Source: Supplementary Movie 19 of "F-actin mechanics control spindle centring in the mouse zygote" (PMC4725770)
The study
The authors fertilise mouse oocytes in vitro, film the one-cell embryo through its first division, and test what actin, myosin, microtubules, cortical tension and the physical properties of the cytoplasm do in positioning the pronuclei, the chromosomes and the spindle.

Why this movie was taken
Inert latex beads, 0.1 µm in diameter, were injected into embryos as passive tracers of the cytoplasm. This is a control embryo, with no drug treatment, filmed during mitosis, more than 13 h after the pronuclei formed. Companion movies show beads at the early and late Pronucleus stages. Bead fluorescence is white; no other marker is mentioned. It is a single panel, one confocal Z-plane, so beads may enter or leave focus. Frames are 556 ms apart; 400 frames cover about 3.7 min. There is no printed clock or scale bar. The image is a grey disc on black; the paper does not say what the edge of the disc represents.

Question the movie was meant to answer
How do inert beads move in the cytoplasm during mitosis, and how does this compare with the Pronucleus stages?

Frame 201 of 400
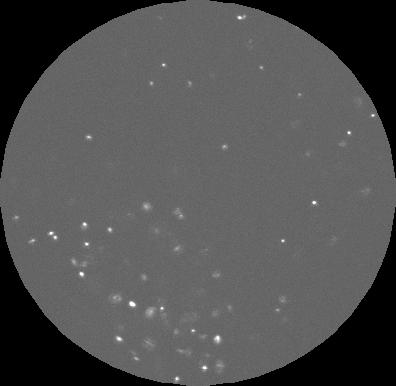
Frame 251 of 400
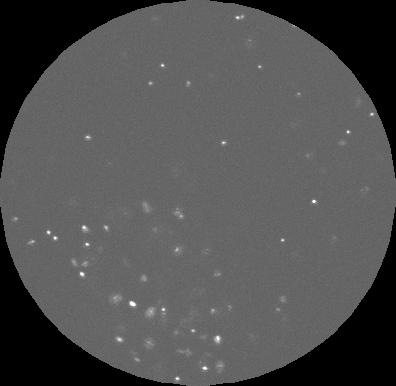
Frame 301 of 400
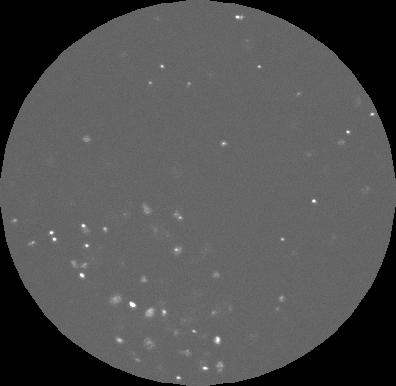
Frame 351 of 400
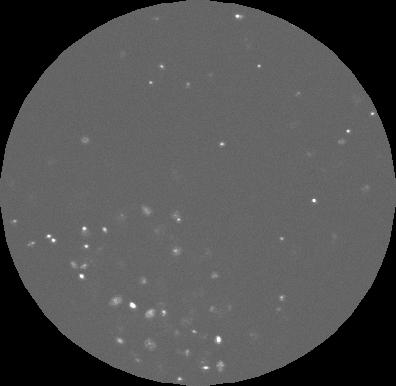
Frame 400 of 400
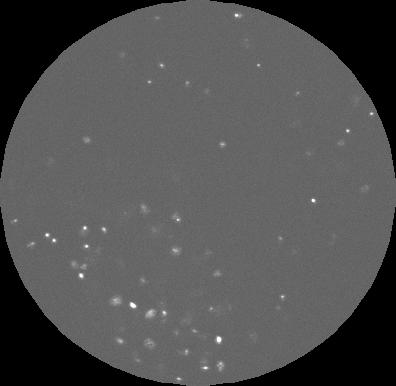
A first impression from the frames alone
A lone bead makes one fast, straight inward run, then stops. My earlier frame-by-frame notes (the run falls between sheet panels) show one bead, after holding its place, crossing about 5% of the disc diameter in about 2 s. It passes through intermediate positions, sharpens and then stays put, while its neighbours do not follow. Earlier measurement put this at about fifty times the typical displacement over the same interval, so it is hard to explain as the tail of caged jitter. If the disc roughly spans a mouse zygote of about 80 µm (unconfirmed, no scale bar), the speed would be near 2 µm/s, at the fast end for motor cargo. Inference: the bead, or an organelle or compartment it sits in, was briefly hauled or struck. Inward travel could suit transport along microtubules, but polarity and tracks are unlabelled. It would mean the nominally passive tracers sometimes report transport.

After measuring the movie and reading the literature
Supposedly passive beads occasionally dash across egg cytoplasm
In a one-cell mouse embryo a tiny tracer bead that had barely moved for over three minutes dashed about 3.5 micrometres in under three seconds, and three more lone dashes, in other directions, appear in the two earlier-stage embryos, so these "inert" beads are now and then moved actively; what moves them is untested.

What cannot be settled comes first. No bead movie with nocodazole, cytochalasin or labelled filaments exists, so the cause is untested, and the mitotic case is one bead.

Biologists inject inert beads to ask how stiff or fluid a cell's interior is. In this study mean bead speed falls in mitosis, and the authors read this as a thicker cytoplasm. One bead in the mitotic movie does something an average hides.

It creeps only a few pixels in 200 s. Then, in frames 362-367, it travels 22 px along an almost perfectly straight line and stops. It is one object: it passes through intermediate positions, its image smears along the path, the place it left empties, and the place it reached had been empty. The other 73 measurable beads do not move with it; the nearest, 22 px away, is still. Taking pixel size from the same study's scale bar (an inference), the run is about 3.5 um, peaking near 2.3 um/s. "Fifty times typical" becomes 36 times, and "stays put" is not exact: it slips back by about a fifth.

The early-Pronucleus movie holds one such run and the late-Pronucleus movie two, each passing the same test, though one has only three baseline frames. That makes four long runs in three embryos. Only one of four points inward, so direction here is probably chance. Slipping back occurs in two of four, once among drifting neighbours, and other beads sometimes drift as far, so I do not claim elastic recoil. Counts are too small to rank stages.

The best reading is brief active movement, plausibly a bead stuck to or enclosed in a motor-bearing cargo. The speed is roughly ten times that of the paper's actin foci, which favours microtubule motors. Against that, the paper's metaphase image shows microtubule-tip signal mainly in the spindle, while actin foci are spread through the cytoplasm (Fig. 7), and this bead started far from the disc centre. A snapping tether or a kick from an actin vesicle remains possible.

The source paper reports only mean velocities, and no figure or supplement viewed plots beads. The nearest opened work already says endocytosed beads ride microtubule motors and checks its tracers for directed motion; frog egg extract shows dynein-driven organelle bursts. Older reports of saltating injected beads are a memory I could not retrieve.

This is a real, repeated, probably new case of a known behaviour. Its message is modest: here the tracers are not always passive, and their speed distributions deserve plotting. My tracking of one movie per stage also shows no clear mitotic slowing, though it includes noise.

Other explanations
1. Two beads exchanging focus: <0.02. Intermediate positions, blur, origin emptied, destination empty before.
2. Stage jerk, drift or splice: <0.01. 73 other beads still; no frame-difference jump.
3. Tail of caged thermal jitter: <0.02. 36 times the 5-frame median, straightness 0.99.
4. Local streaming: about 0.03. Bead 22 px away moved -0.3 px. Shorter displacements in crowded Movie 4 (e.g. frames 58-66) have co-moving neighbours and may be flow or linking errors; not counted.
5. Release of stored elastic tension (tethered bead snapping over): about 0.2. For: single fast peak in 3 of 4 runs; slow creep before the run. Against: the frames 3-15 run in Movie 8 is sustained and stepwise.
6. Kick from, or brief capture by, an actin/Myosin-V vesicle: about 0.2. For: actin foci fill the metaphase cytoplasm (Fig. 7c) and the authors' framework predicts kicks. Against: about tenfold faster than the foci speed they report.

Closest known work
Nearest opened: PMC2737638 (keyword passages). Carboxylate beads shot into fibroblasts are treated as inert and checked for absence of directed motion; it states that endocytosed beads undergo microtubule-motor transport. Same: mechanism and caveat. Differs: different cell, no runs reported.
PMC4725770 (source; opened): same beads, mean speeds only, read as viscosity.
PMC7054987 (keyword passages): same group, same 0.1 um beads in prophase oocytes at 500 ms, with aggregates and oil droplets; active diffusion and size-dependent centring bias. Differs: oocyte; no single-bead micrometre-scale run in those passages.
PMC7759381 (keyword passages): frog egg extract; bursts of dynein-dependent inward organelle movement; dynein-coated beads move to the aster centre. Differs: centrosomal asters, coated beads.
PMC8896832 (keyword passages): microtubule movement drags inert particles in the fly ovary, collectively, about 0.14 um/s.
PMC12937800 (abstract only): motor-driven pause-and-run.
Left as new: only the observation of such runs (4 in 3 embryos) in the mouse zygote, mitosis included (1 run). From memory, not retrieved: 1980s reports of saltatory microinjected beads in cultured cells and poleward beads in sea urchin eggs; if right, the kind of event is decades old.

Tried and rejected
Focus exchange, drift, splice: rejected. Preferred inward direction: 1 of 4, not supported. Mitosis-specific: rejected; long runs are 1 in 268 bead-min (mitosis), 1 in 413 (early), 2 in 319 (late), too few to compare, and beads running out of focus are missed. Unusually bright bead: 43rd percentile of 74. Recoil as a rule: along-path position from stop to 28-33 frames later was 22.1 to 16.8 (this run), 28.6 to 22.9 (early; neighbours also drifted -1.7 to -3.6), 18.4 to 18.0 and 31.3 to 33.4 (late): 2 of 4, not general. My tracking does not reproduce a clear mitotic slowing: mean step 0.48 (early), 0.38 (late), 0.46 px/frame (mitosis), one movie each and noise included. First tracking call failed on the other movies from an edge error and was repeated. Classic bead-saltation papers were not found in the searchable set.

